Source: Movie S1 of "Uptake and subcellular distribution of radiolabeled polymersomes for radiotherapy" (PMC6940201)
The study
The authors examine how cultured cells interact with polymersomes, nanoscale hollow particles made of block copolymers and intended as carriers for alpha-emitting radionuclides. They use high-content, live-cell confocal and super-resolution microscopy to follow the particles.

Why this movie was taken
It follows living cells from the start of exposure to the particles. The cells are PNT2C2 (human prostate epithelial line) stably expressing CAAX-GFP (green), a marker targeted to the plasma membrane. The polymersomes carry the lipophilic dye PKH26 (red); they are probably about 80 nm across and at 1E11 per mL, as in the related experiments, but this is not stated for this movie. There is no nuclear marker. Single panel, two-colour fluorescence; whether it is one optical plane or a projection is not stated. Imaging began immediately after particles were added, one frame every 20 min; the printed clock runs from 20 to 180 min (9 frames). Scale bar 20 µm.

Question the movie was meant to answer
Where are the particles relative to the cells over about three hours, what do the cells themselves do, and do all cells in the group behave alike?

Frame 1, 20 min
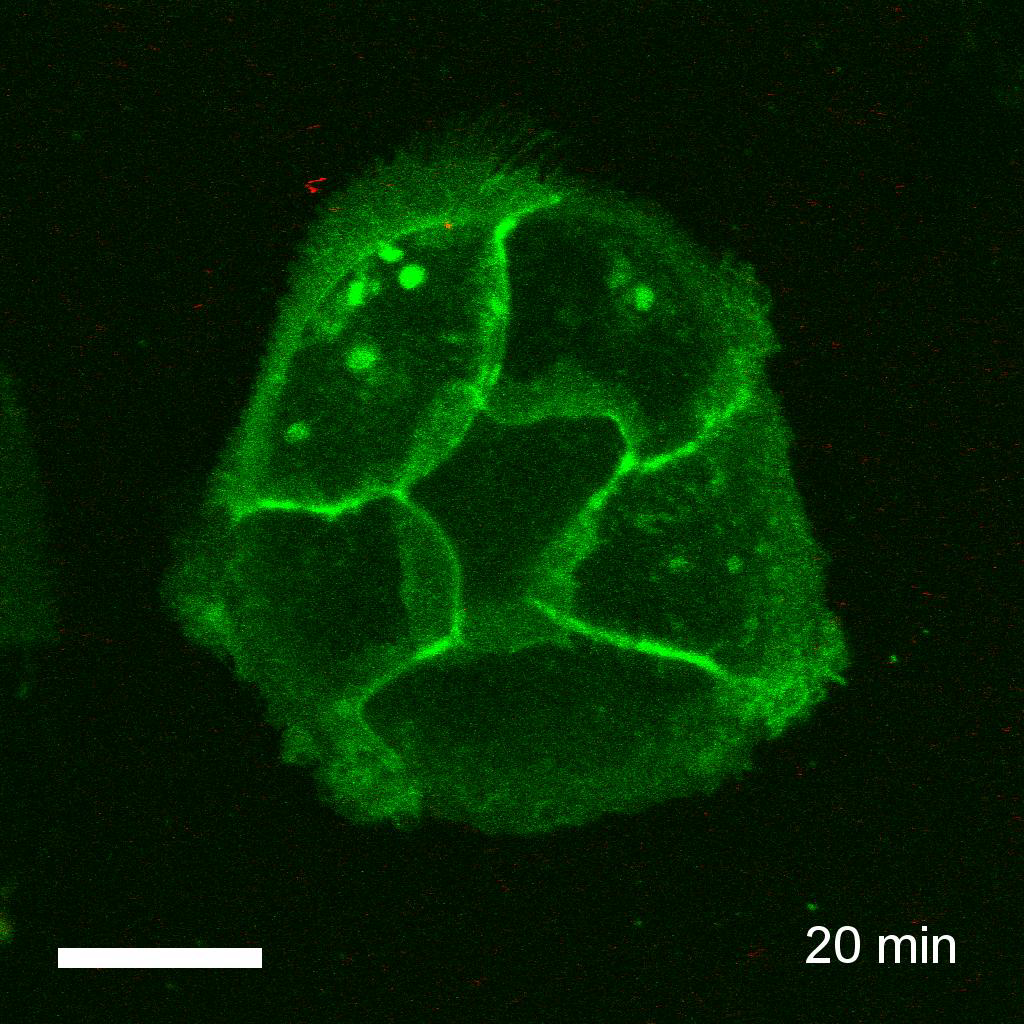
The system is a small island of six prostate epithelial cells, five surrounding one that has no free edge. CAAX-GFP is lipid-anchored to the inner face of the plasma membrane, so it outlines each cell and can also mark internal membranes. The contacts shine brightest, where two membranes stand side by side and nearly edge-on. Broader bands beside some contacts are probably sloping or overlapping membrane. The outer cells spread thin lamellae onto the free substrate, with a ruffled rim and, along one margin, fine fibres.

Epithelial cells constantly internalise membrane and sort it through endosomes to recycling or lysosomes. The experiment asks whether PKH26-loaded polymersomes enter by such routes, and how soon. At about 80 nm (probable here), a particle is below the resolution limit, so a spot could be one particle or a cluster.

At 20 min, uptake has barely begun, if at all. Most PKH26 signal is sparse specks and short streaks outside the cells, probably particles drifting during the scan, plus some noise. One spot coincides with the membrane of an outer cell; whether it is bound or internalised is unclear. That cell already holds several large CAAX-GFP-rich bodies without detectable PKH26, probably endosomal compartments. Two neighbours have fewer and the rest almost none, so the cells differ from the outset.

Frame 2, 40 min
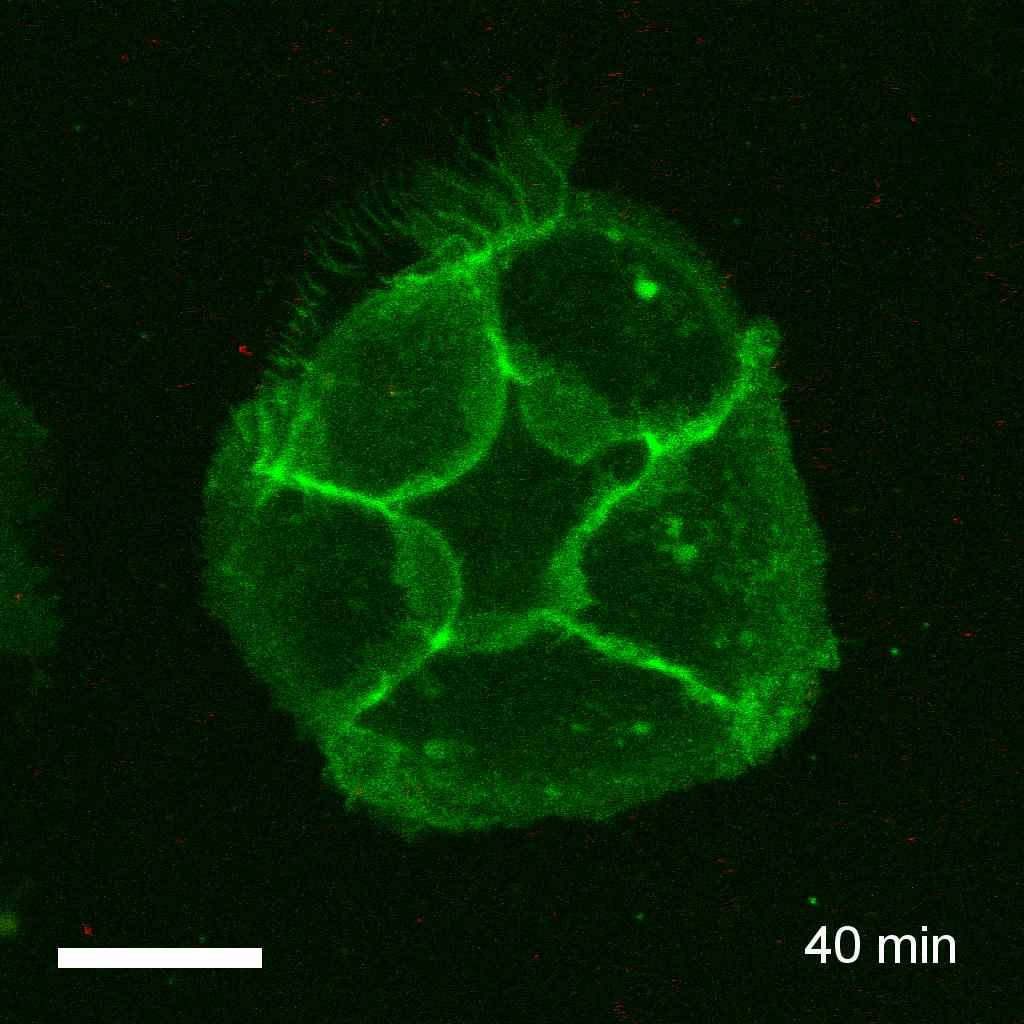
The outer cell that held most of the CAAX-GFP bodies is pulling in and rounding up. Its lamella has withdrawn from the free edge, leaving a comb of retraction fibres still anchored to the substrate, and its contact with the central cell now bulges outward, as expected if cortical tension rises. Its large bodies are no longer visible and its interior has a more even GFP haze; they may have dispersed or left the focal plane as the cell thickened. Preparation for mitosis would explain all this, but without a nuclear marker a simple edge retraction remains possible.

The neighbour across its shortened contact has pushed a broad lobe over or under the central cell, so the junctions are adjusting. The lowest cell now shows several small GFP-rich bodies.

PKH26 remains almost entirely outside. The earlier membrane spot is no longer visible there, and one tiny speck lies within the rounding cell's outline, too little to establish uptake.

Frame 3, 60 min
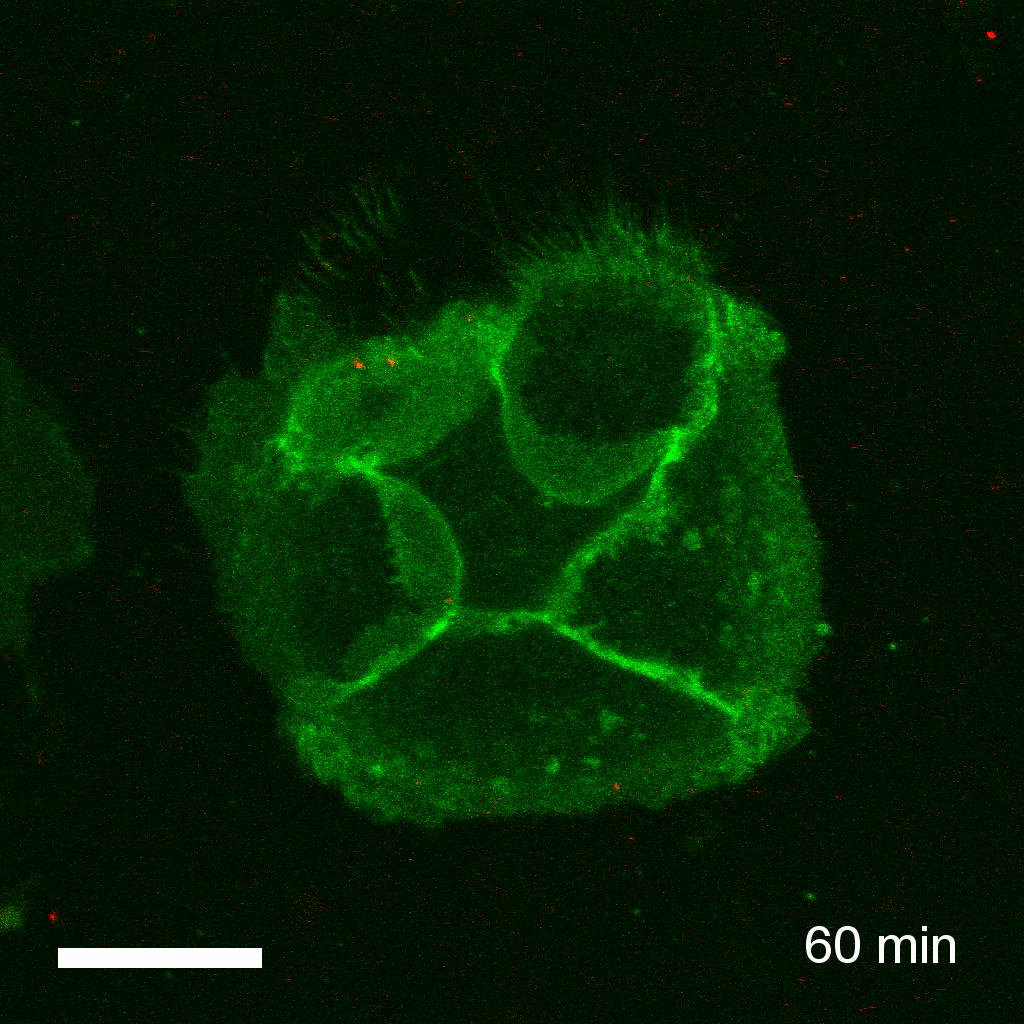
A second outer cell is now retracting. The cell that pulled in first has shrunk to an oblong footprint about 20 µm long and left clusters of retraction fibres stranded on the substrate. Its border with the central cell no longer bulges. CAAX-GFP fills most of it, probably because the section grazes sloping membrane near its base. An oblong outline could be a mitotic cell elongating in anaphase or a cell simply retracting, and without a nuclear marker the two cannot be told apart yet. A thin, dim lamella, probably from the lower-left neighbour, is moving onto substrate the first cell gave up.

The neighbour with the lobe has since lost its smooth lamella, gained a fringe of fibres and become rounder, while its lobe reaches further across the central cell. Its large GFP-rich body is no longer visible. It may be rounding independently, or responding to contraction passed on through shared junctions.

PKH26 now appears with cells: two bright spots inside the first cell's outline near its free edge, with fainter ones at a junction and in the lowest cell's lamella. Binding or early uptake is likely beginning, but surface and interior cannot be separated here.

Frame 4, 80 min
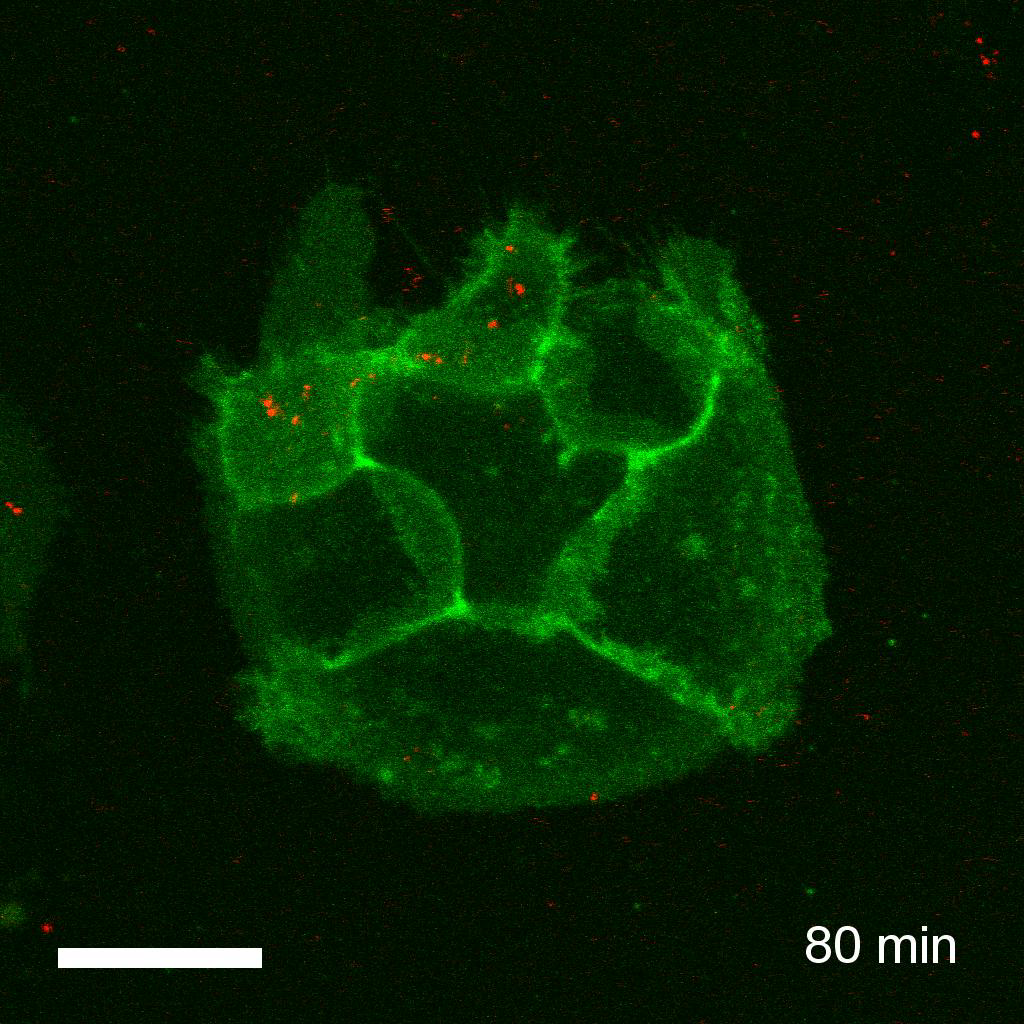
The first cell has probably divided. Where one oblong cell lay at 60 min, two smaller bodies now sit at the ends of its long axis, each rimmed by CAAX-GFP and joined by a narrow, membrane-rich strip, probably the cleavage site or a midbody bridge. That makes mitotic rounding the best reading of the earlier retraction. The presumed daughter at the free edge carries short spikes and is probably respreading, while the central cell bulges into the gap between the two.

The second retracting neighbour has kept shrinking and has largely withdrawn its lobe from the central cell. It may be entering mitosis too, or yielding space. Thin lamellae reach into vacated substrate on both sides of the island, including a tall tongue beside one daughter that probably comes from a neighbour beneath it.

PKH26 has risen from two bright spots to about fifteen, shared between both daughters and strung along the strip joining them; the other cells have few. Bound particles or endosomes may have been partitioned and more captured: in other cells, clathrin-mediated endocytosis shuts down early in mitosis and resumes in late anaphase (PMC3924242). These thicker cells may also place more membrane in focus, so internalisation remains unproven.

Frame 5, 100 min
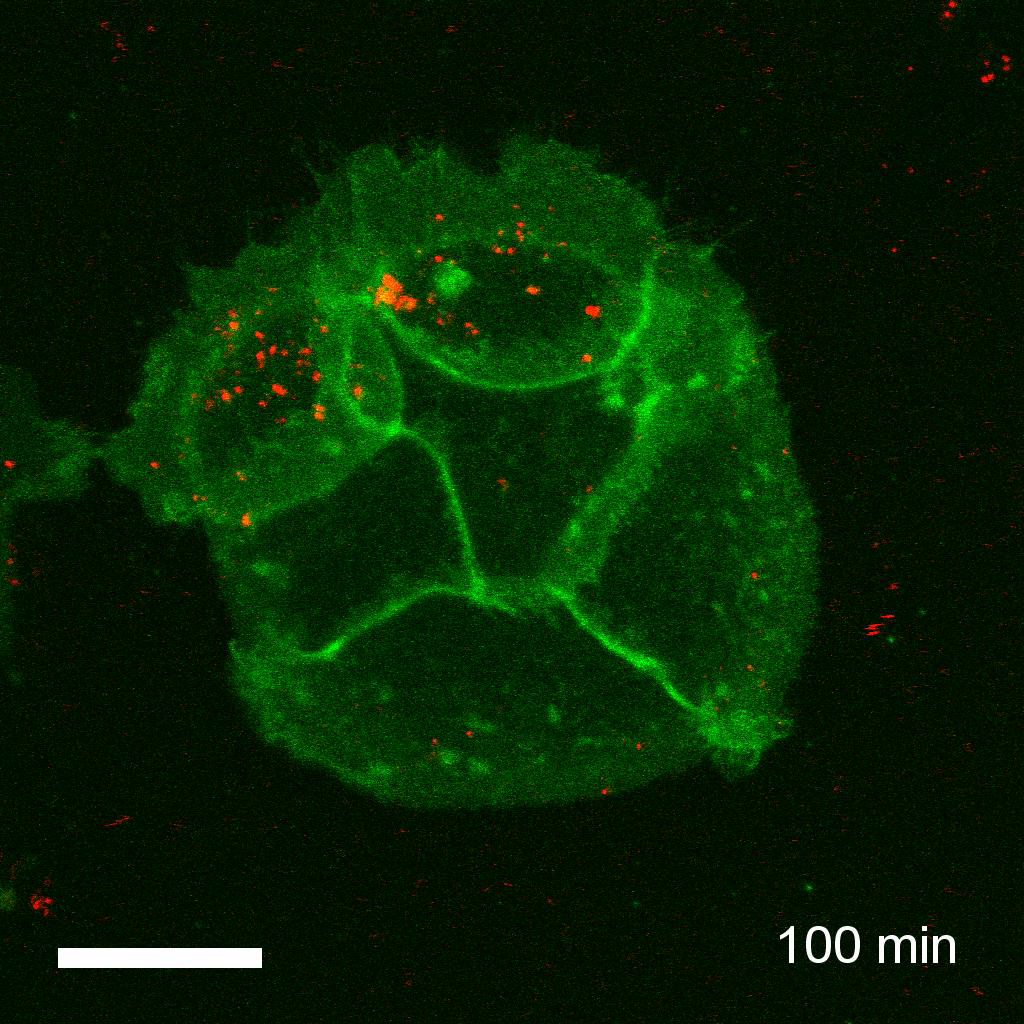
Both presumed daughters have respread rapidly, as expected after mitosis when cells rebuild their adhesions. Each has extended a broad lamella, and one now touches a process from a cell outside the island. The other, now much larger, bulges into the central cell, reversing the earlier curve. The second retracting neighbour can no longer be outlined; only a membrane-rich wedge remains in its place, beside the expanding daughter. It may be overlapped or squeezed there, or rounded for mitosis above the section, as confined epithelial cells can rise to divide and then return (PMC4696517). No cleavage is visible, and one section cannot decide.

PKH26 has jumped to dozens of spots, nearly all in the two daughters: about 5–7 per 100 µm², against 1 or fewer in the other cells. Many lie over interiors dark for CAAX-GFP, where the section probably passes through cytoplasm, so endosomal uptake is better supported, though not proven. A large cluster sits where the daughters meet, close to specks previously in the gap, so spreading may have swept up particles there. A large GFP-rich body nearby lacks PKH26, so not every compartment is loaded. Recent division tracks with high particle load here, though one division cannot show cause.

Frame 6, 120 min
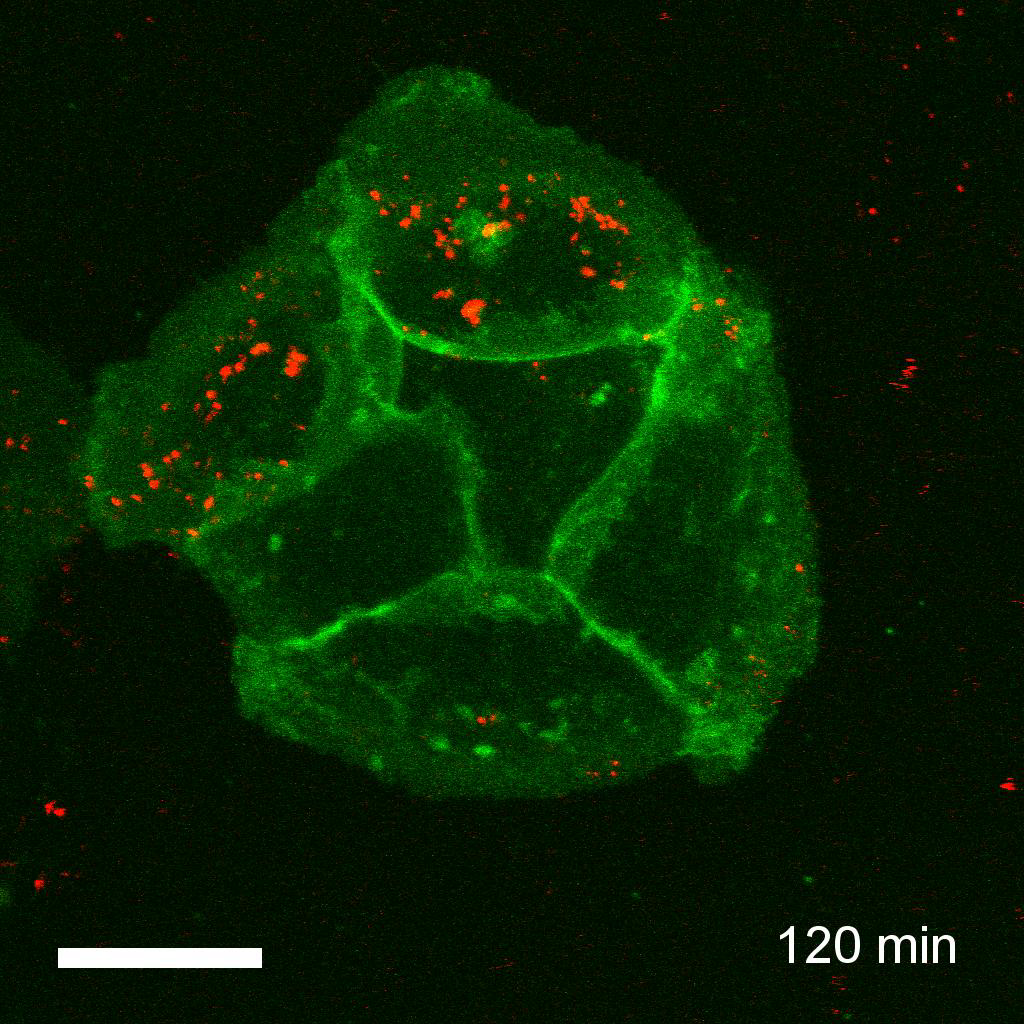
The two presumed daughters keep spreading and are probably concentrating polymersomes in endosomes. Each has replaced its spiky margin with a broad, smooth lamella, and the outer one now broadly abuts or overlaps the cell outside the island. PKH26 spots are more numerous, with more coarse clusters, mostly arranged around membrane-poor interiors that may include the nuclei. That pattern suggests sorting and clustering of endosomes, though surface particles could still contribute.

The large cluster where the daughters met is gone. A similar one lies inside the upper daughter, but 20-minute sampling cannot show that it moved inward. One bright spot now overlaps this daughter's GFP-rich body, previously unlabelled, as if particles have reached that compartment, although overlap in the image does not prove entry.

Loading is no longer confined to the pair. Several spots have appeared over the membrane-rich wedge where the second retracting neighbour was lost, and about ten over the visible part of the outside cell, which held one or two before and has shown no division. The rest of the island remains lightly loaded. Six cells can be outlined where one division should leave seven, which fits the lost neighbour being hidden above or beneath the others.

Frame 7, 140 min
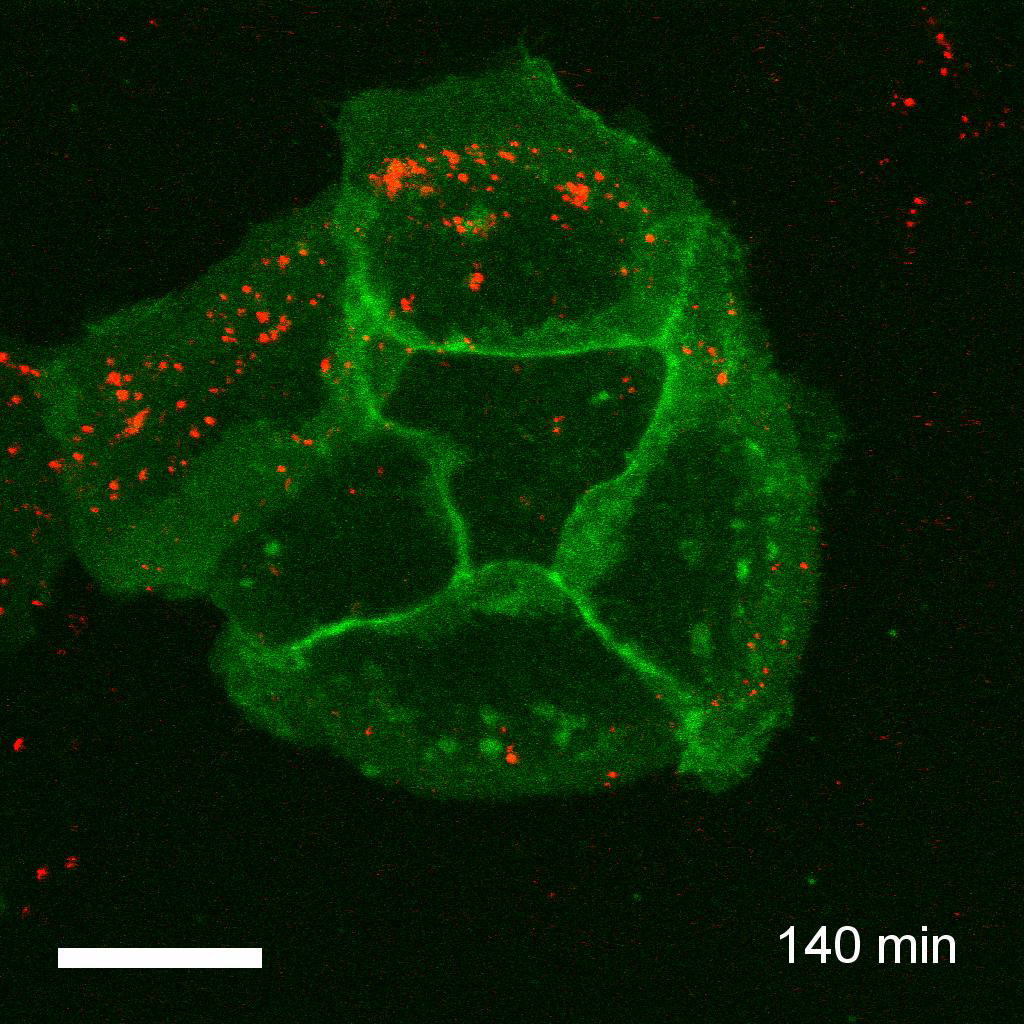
The two heavily loaded presumed daughters are probably gathering polymersomes into endosomal clusters. In the upper one, PKH26 spots now form an arc around the free-edge side of its membrane-poor interior, with two coarse clusters, while its thin lamella is almost free of them. Transport of endosomes back from the margin could build such an arc, but frames 20 min apart show no direction of travel. More spots adjoin its GFP-rich body. Its partner has spread further over or against the outside cell and keeps its spots scattered, so the pair no longer look alike.

Uptake or binding is also rising elsewhere. The central cell, despite lacking a free edge, shows about ten spots over its interior, up from about three and probably captured through its exposed upper surface. The right-hand cell gains small spots near its outer margin. These cells lag rather than refuse particles. The outside cell's visible strip is now about as densely spotted as the pair, although some of those spots may belong to the overlapping daughter.

Spots persist over the wedge where the second retracting neighbour was lost, and a thin, faint lamella now projects beyond the right-hand cell's margin close by. That cell may be starting to respread from above the section. The upper cell's junction with the central cell has nearly straightened, suggesting forces are more balanced.

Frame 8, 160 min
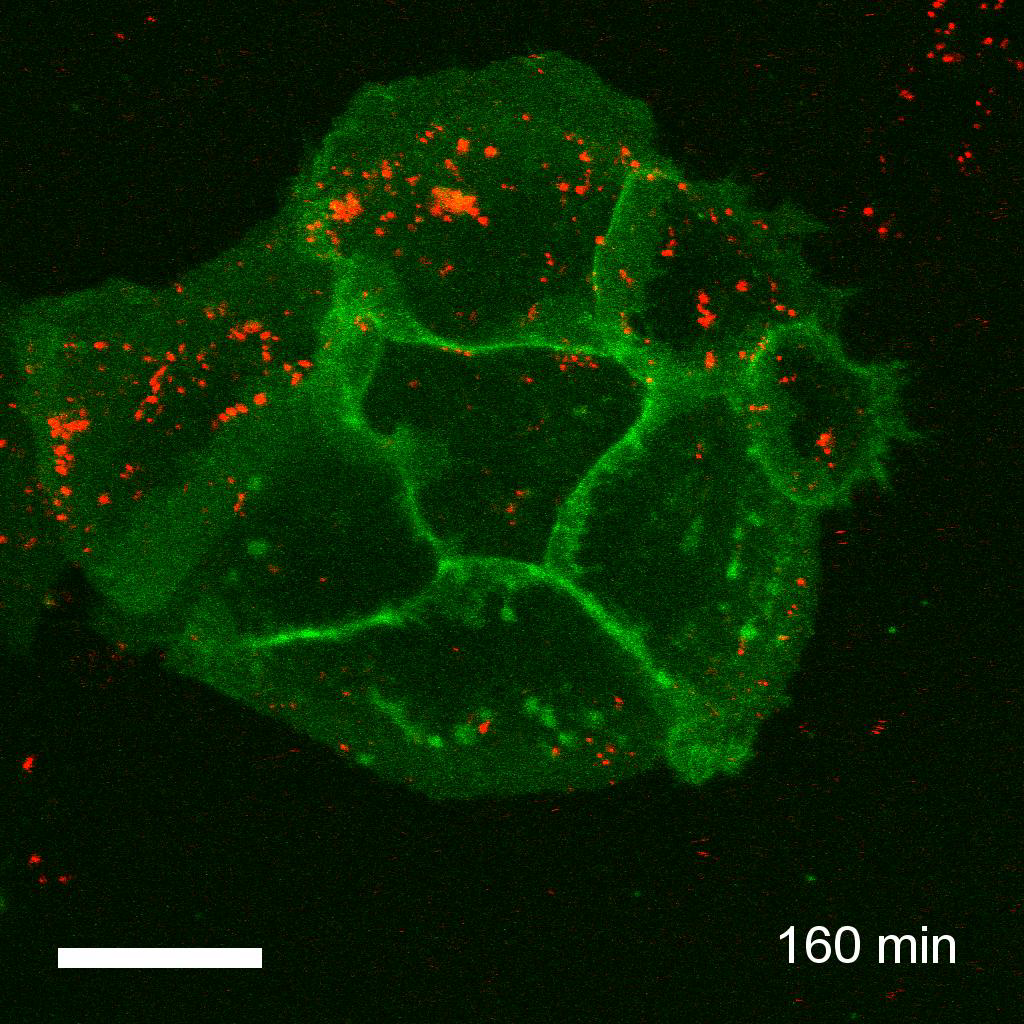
The second retracting neighbour has probably divided, and its two daughters are settling back into the island. Two new CAAX-GFP-rimmed cells now sit between the upper and right-hand cells, near where that neighbour was lost. Both have spiky margins like the earlier respreading cell, and the smaller overlaps or presses on the right-hand cell. The upper cell has ceded ground and forms a fresh junction with the nearer one. Eight outlines fit six cells plus two divisions; the missing cell was probably rounded above the focal plane, as mitotic epithelial cells can leave confinement and their daughters return (PMC4696517). Its cleavage was not seen, so reappearance of hidden cells remains possible.

Both newcomers already carry PKH26: about 30 spots in the larger and 17 in the smaller, close to equal for their areas, at 7–8 per 100 µm². The load therefore gives no sign of uneven sharing, and much of it was probably gained before or during respreading. In the upper cell, a large cluster now lies beside or over where its GFP-rich body was, while another stays near its free-edge margin. They are no larger than its biggest earlier cluster, so regrouping of endosomes fits as well as fusion. The central cell gains a small row beneath its upper junction, while the island's non-dividing cells remain lightly loaded at 2–3 per 100 µm².

